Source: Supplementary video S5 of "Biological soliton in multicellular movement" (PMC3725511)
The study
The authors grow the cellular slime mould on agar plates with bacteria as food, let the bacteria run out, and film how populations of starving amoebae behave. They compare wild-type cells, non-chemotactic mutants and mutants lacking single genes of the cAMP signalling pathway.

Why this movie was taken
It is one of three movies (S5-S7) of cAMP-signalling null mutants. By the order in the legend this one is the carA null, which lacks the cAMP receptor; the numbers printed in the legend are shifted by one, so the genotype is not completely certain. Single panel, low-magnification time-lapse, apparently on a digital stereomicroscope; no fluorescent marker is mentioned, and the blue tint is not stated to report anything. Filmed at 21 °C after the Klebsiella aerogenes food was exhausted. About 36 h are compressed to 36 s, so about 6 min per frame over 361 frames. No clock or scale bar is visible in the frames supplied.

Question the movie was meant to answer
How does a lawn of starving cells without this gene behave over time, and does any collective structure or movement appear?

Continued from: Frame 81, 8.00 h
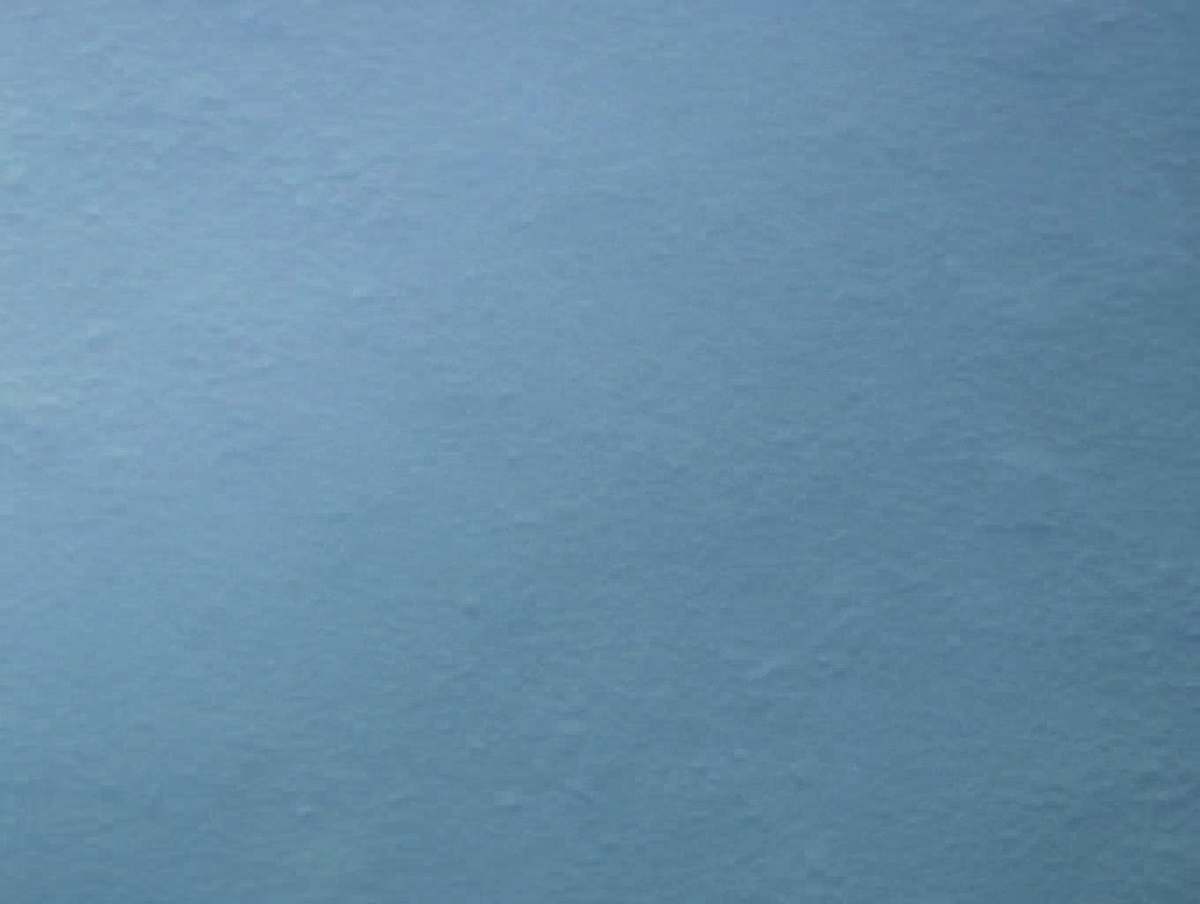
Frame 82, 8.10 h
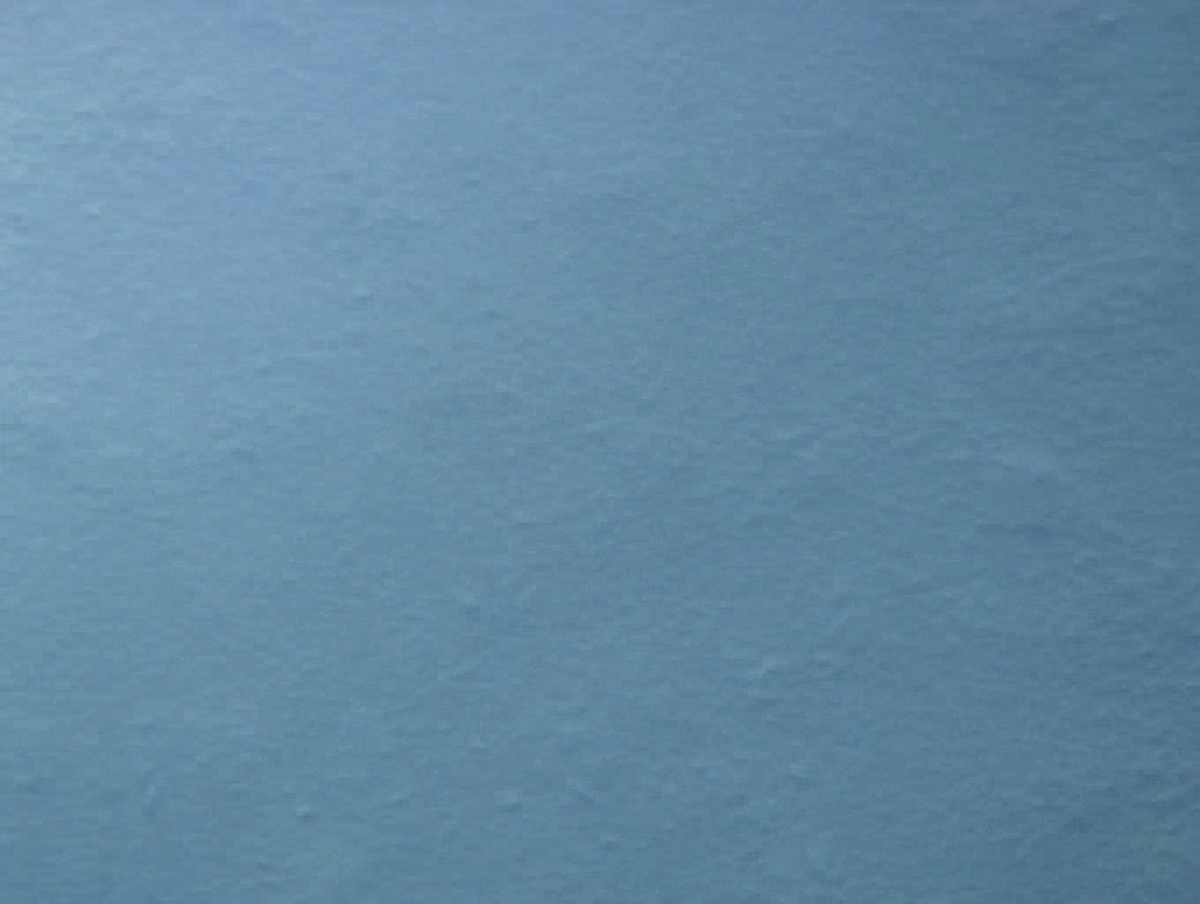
The starving amoebae take no visible collective step in these six minutes: they remain one unbroken sheet, with no stream, mound, cleared zone or travelling band. The better-lit side dims a little, but its fine relief shows no coherent displacement or new packing pattern, so lighting explains this better than cells changing shape together in response to cAMP.

The compact lump in the lower part of the lawn is still recognisable, so its flatter look at 6.80 h was probably image softening rather than cells dispersing. It and the pale patch keep their places without visibly recruiting neighbours. Such persistence without growth suits passive heaps or uneven agar better than signalling centres, though one frame interval adds little to the case for lost cAMP sensing. Individual cells may still be crawling within the sheet, but compression hides movement on that scale.

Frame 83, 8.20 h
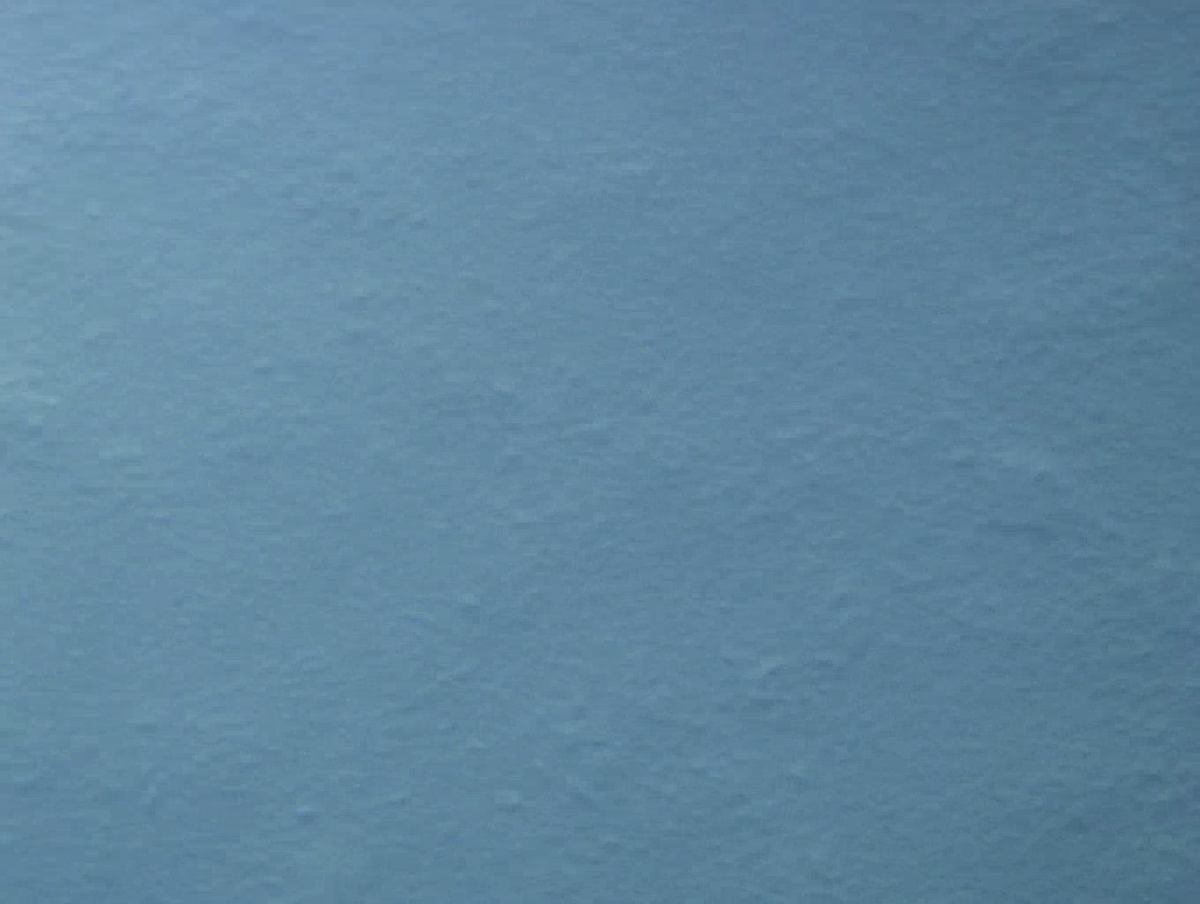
The starving amoebae take no visible collective step in these six minutes: the sheet stays unbroken, with no stream, mound, cleared zone or travelling band. The better-lit side dims further, but its relief shows no shared displacement or new packing, so shifting illumination remains a better explanation than a coordinated change in cell shape. The compact lump, the pale patch and a few small bumps in the lower part of the lawn hold their places without recruiting neighbours.

An unchanging sheet need not mean inactive cells. In other work, starving *Dictyostelium* keep crawling and recycle their own contents by autophagy, so these cells are probably alive and motile but unguided. Without cAR1, they would also fail to build up the early developmental proteins that relay and adhesion need, leaving little to turn chance contacts into growing groups. Single cells are not resolved here, so this remains inference.

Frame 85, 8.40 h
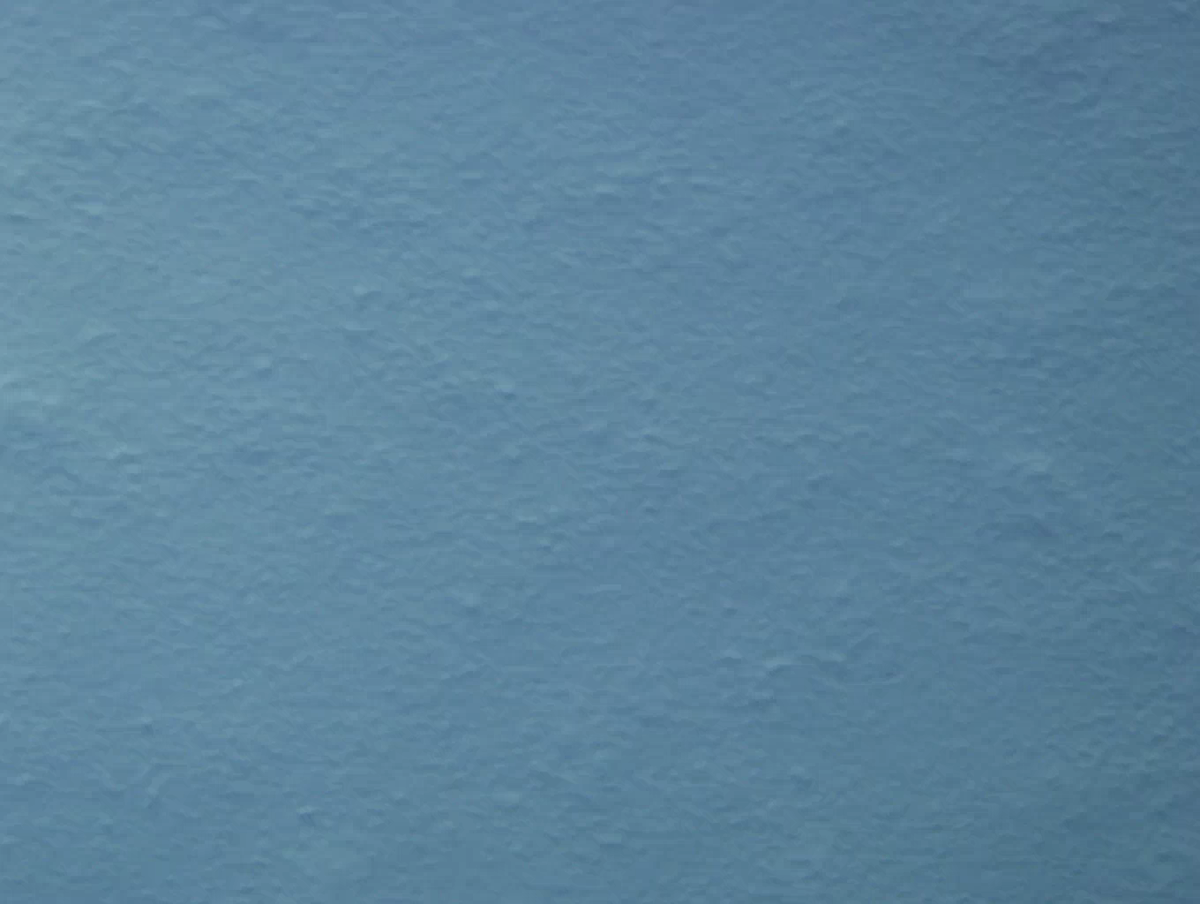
The starving amoebae still form one unaggregated sheet, now visibly covered in fine, closely spaced bumps with no stream, mound, cleared zone or travelling band among them. This relief sharpens across the whole lawn within the last six minutes, too abruptly and uniformly for crawling cells; the video compression has refreshed its detail, just as the extra light finishes fading. The clearer view still shows no large gathering centre, which fits cells that make small, local contacts but cannot recruit neighbours over distance with cAMP.

The bumps are also about a fifth shallower than in the comparably sharp and lit view at 4.80 h. The sheet is probably starting to level out, as remaining bacteria are eaten and cells spread from thicker to thinner places. The pale patch, the compact lump and one small bump near the lower edge persist, whereas another bump beside it is no longer distinct. That heap may have dispersed earlier while compression carried its old image forward, so my 8.20 h claim that the small bumps held their places was too confident.

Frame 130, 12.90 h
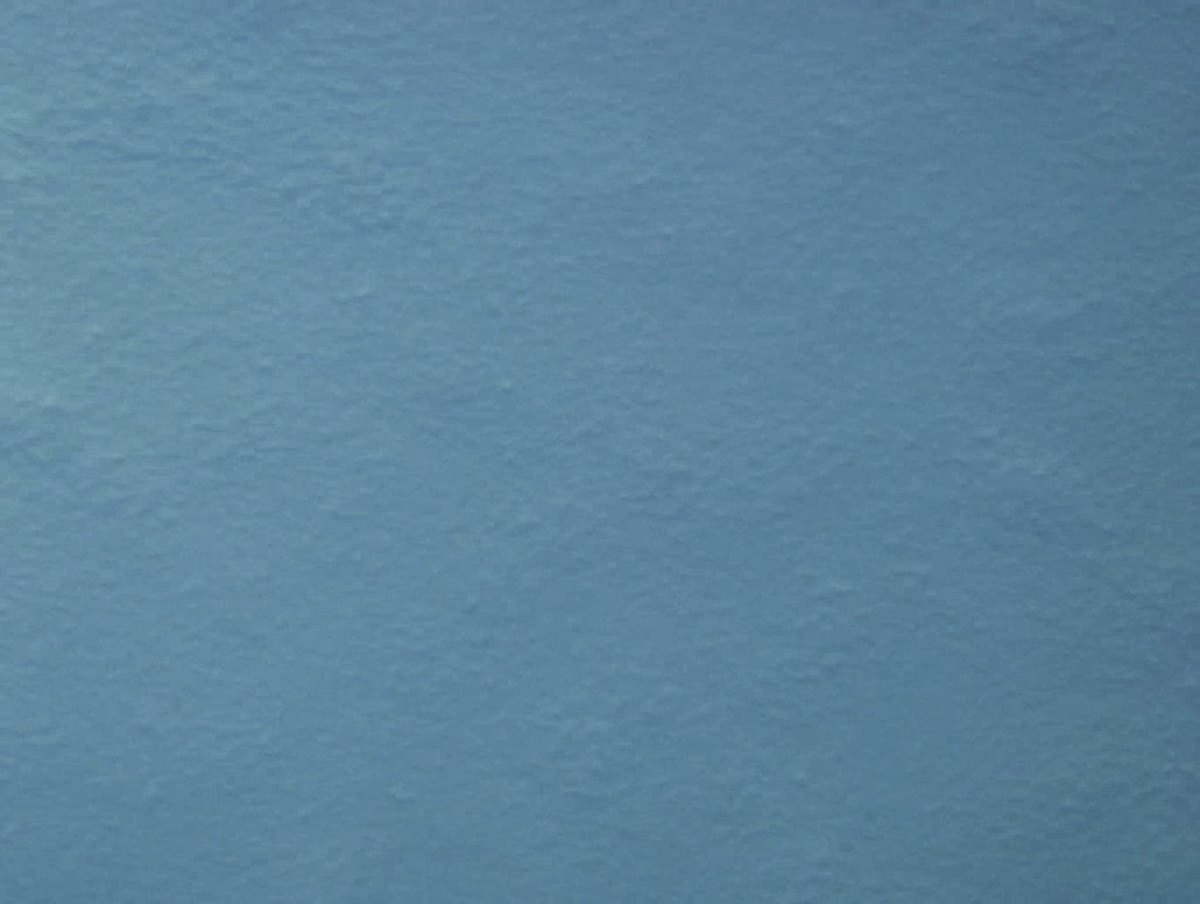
The starving amoebae remain one unaggregated sheet after another 4.5 h, and this long delay makes a signalling defect more likely. Wild-type cells typically aggregate within about 6-12 h of starvation, and the wild-type lawn of the same study has reached standing slug-like structures by about this time in its movie. Here no stream or mound appears, nor any cleared zone or travelling band. The unknown starting point of starvation and the uncertain genotype keep this short of proof.

The fine bumps change pattern without merging into larger groups or moving in a shared direction. The compact lump in the lower part of the lawn disappears around 11.5-12 h, while the pale patch persists. Cells probably crawl into and out of loose contacts faster than they recruit neighbours, leaving the fixed spots to uneven agar or residue. The sheet also goes on levelling: between equally sharp views at 8.40 h and 12.00 h its broader swells lose about an eighth of their contrast under steady light, whereas the finest bumps hardly weaken. Movement without gathering would tend to even out a lawn in this way, as would consumption of the last bacteria.

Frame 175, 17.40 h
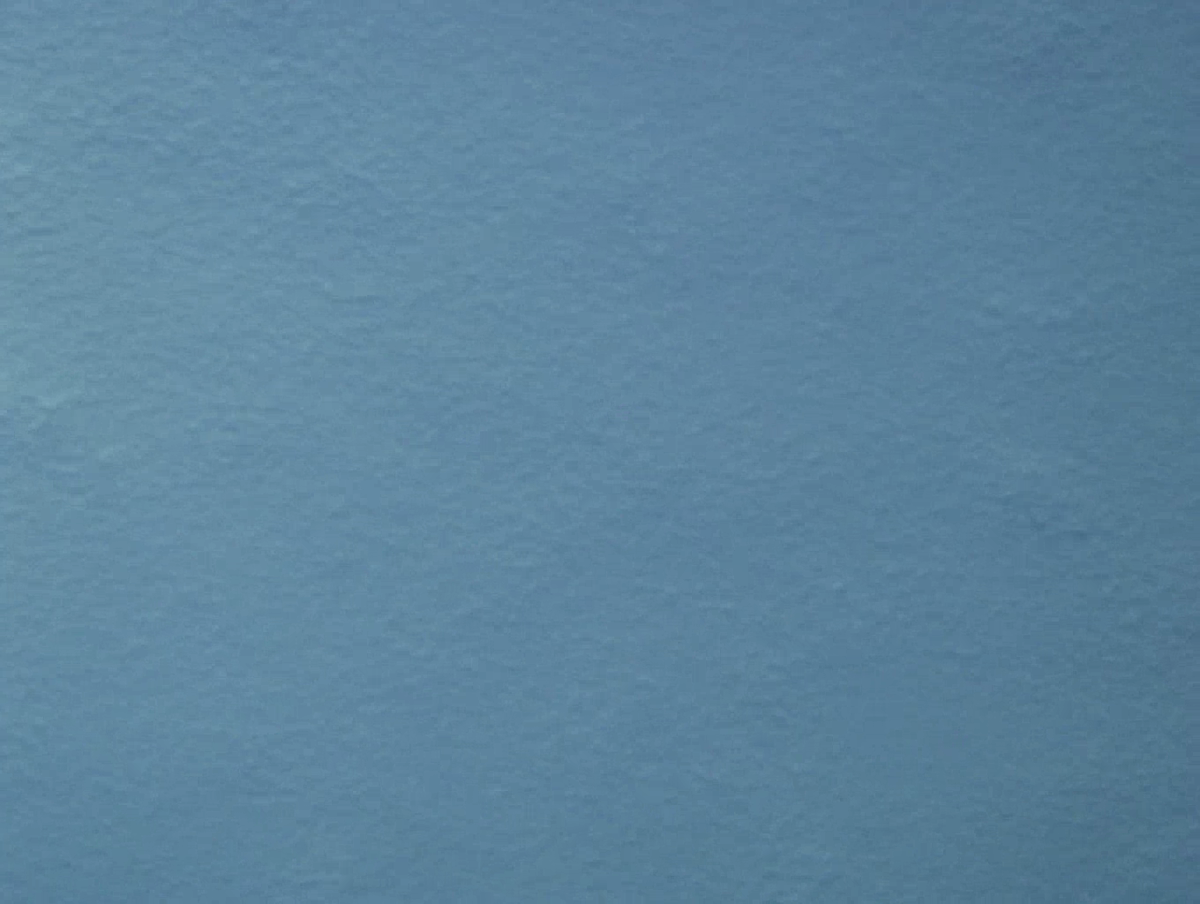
The starving amoebae remain one unaggregated sheet at 17.40 h, and absent collective development is now hard to explain as mere earliness. After this much starvation, wild-type populations have typically finished aggregating and are forming slugs or starting to culminate; here no stream, mound, cleared zone or travelling band has appeared. That fits cells lacking cAMP sensing, and suggests that residual adhesion and other secreted factors have not organised the lawn at a visible scale.

The fine relief changes pattern throughout but does not coarsen, so small heaps are probably breaking up about as fast as they form. One spot is slower: a bright bump on a pale ridge beside the better-lit edge has gained prominence since about 8 h, is most compact and distinct at about 14-16 h, and has begun to soften by 17 h. It may be a loose heap of cells, yet no streams or cleared rim form around it, so it does not act as a signalling centre. The rest of the sheet keeps levelling: equally sharp views at 12.00 h and 16.80 h show the relief roughly an eighth shallower under steady light, as expected if cells spread evenly or the layer thins.

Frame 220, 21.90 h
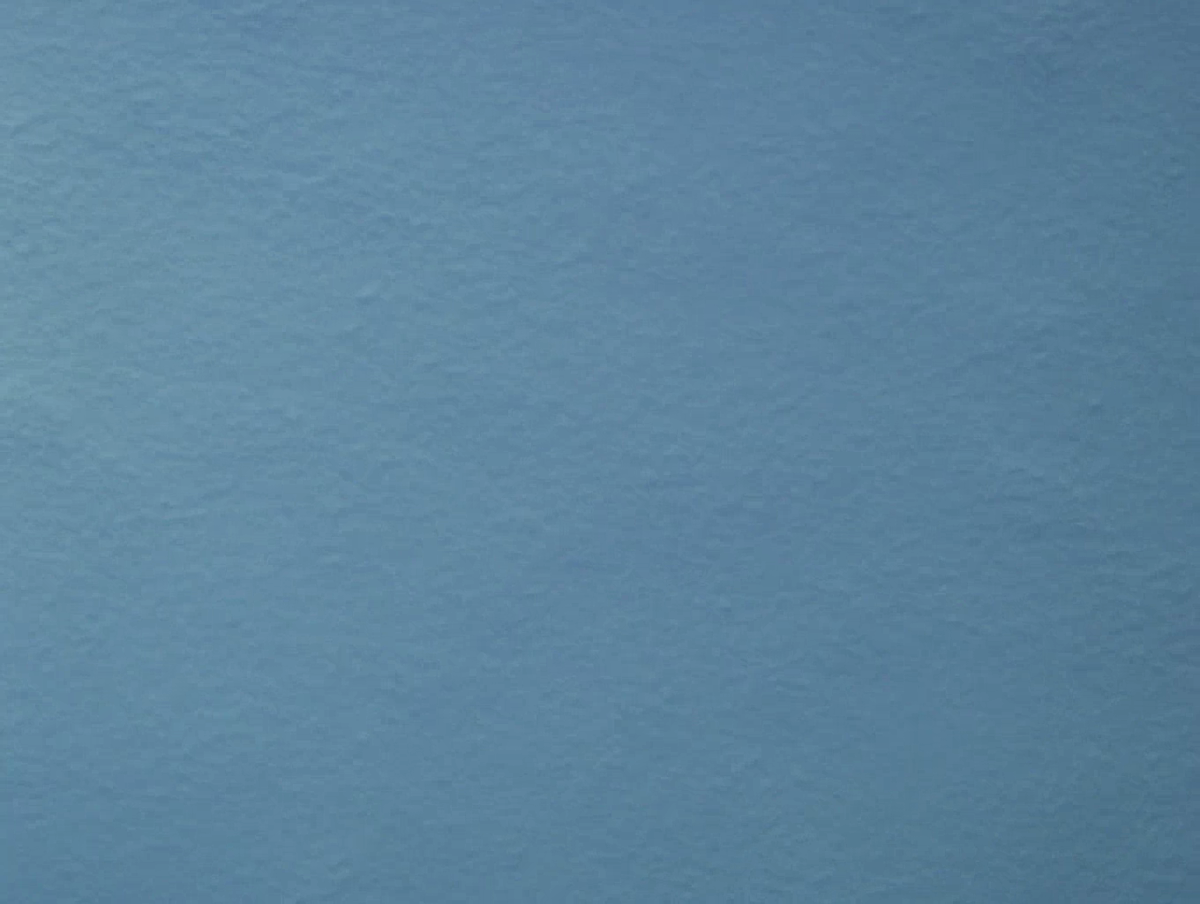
The starving amoebae remain one unaggregated sheet at 21.90 h, at a stage when wild-type populations would typically be building fruiting bodies. No stream, mound, slug or cleared zone has appeared, so the block seems to lie before aggregation rather than simply delaying it. If this is the carA null, other work suggests why backup is poor: the related receptor cAR3 can partly substitute when cells are given cAMP artificially, but without cAR1 signalling they scarcely switch on the genes needed to relay cAMP themselves.

The fine relief keeps changing pattern without coarsening or drifting in a shared direction, which fits cells that still crawl and make only brief contacts. The sheet levels by about another tenth between the sharp views at 16.80 h and 21.60 h. The bright spot beside the better-lit edge loses about half of its peak prominence by 20 h, far faster than its surroundings flatten, so it is probably a loose heap dispersing. A heap that builds over hours and then sinks without recruiting neighbours is what chance contact would give when neither cAMP nor developmental adhesion reinforces it.

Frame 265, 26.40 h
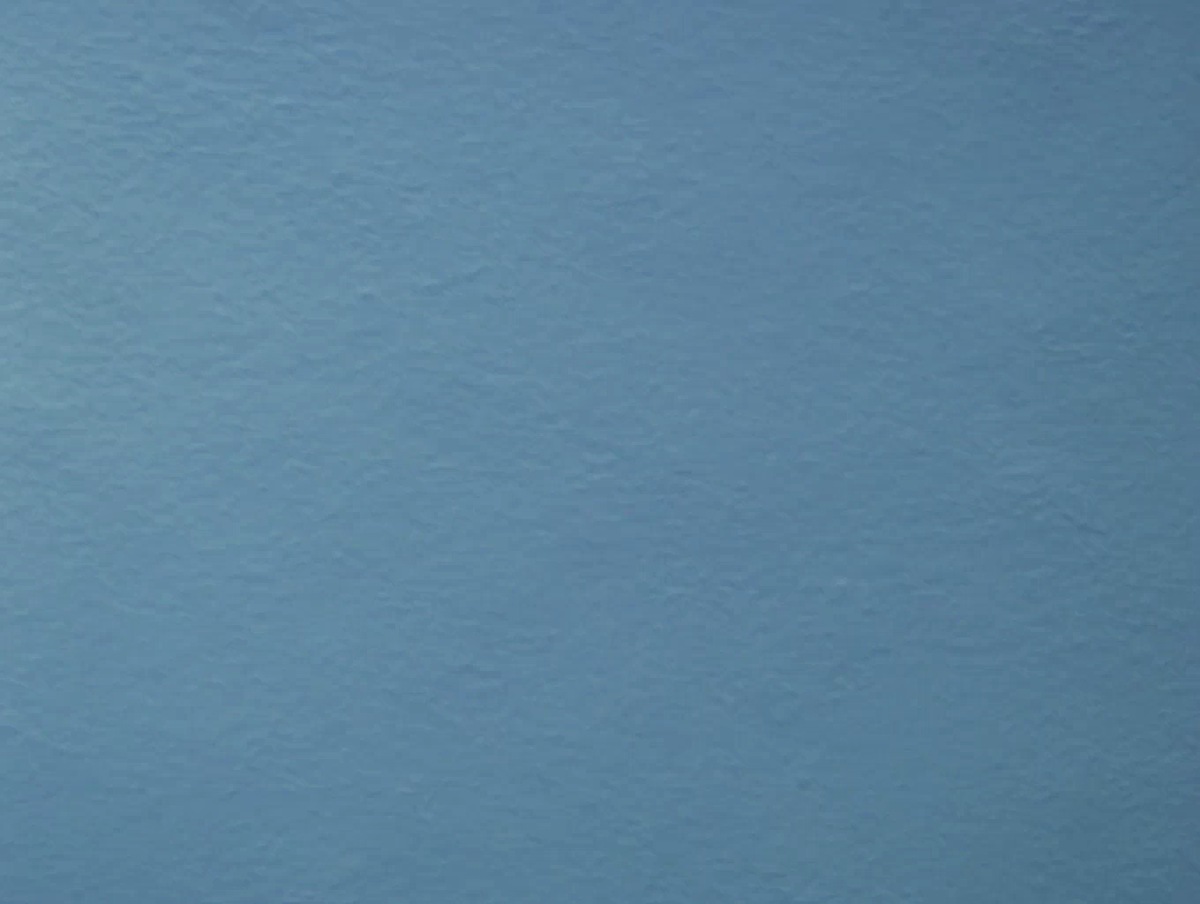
The starving amoebae still form one unaggregated sheet at 26.40 h, past the roughly 24 h that wild-type cells typically need to complete fruiting bodies. No mound, stream, slug or cleared zone appears, which strengthens the case for a block before aggregation. The genotype remains only probable.

No travelling band appears either, though the non-chemotactic KI-5 lawn in the same study forms thick moving ridges. In other work, such KI cells travel in bands by following neighbours they touch, and lose those bands when the adhesion protein TgrB1 is deleted although single cells crawl normally (PMC7213982). Because cAMP pulses induce the tgrB1 and tgrC1 genes (PMC5055082), the cells here probably lack this contact machinery as well as guidance.

The fine bumps keep changing pattern without coarsening or drifting together, and a few small bumps near the centre neither grow nor recruit. Equally sharp views also show the relief slightly shallower than at 21.60 h. Both changes fit continued random crawling within a levelling layer, although single cells are not resolved. The broad pale patch persists, probably as a fixed surface feature.

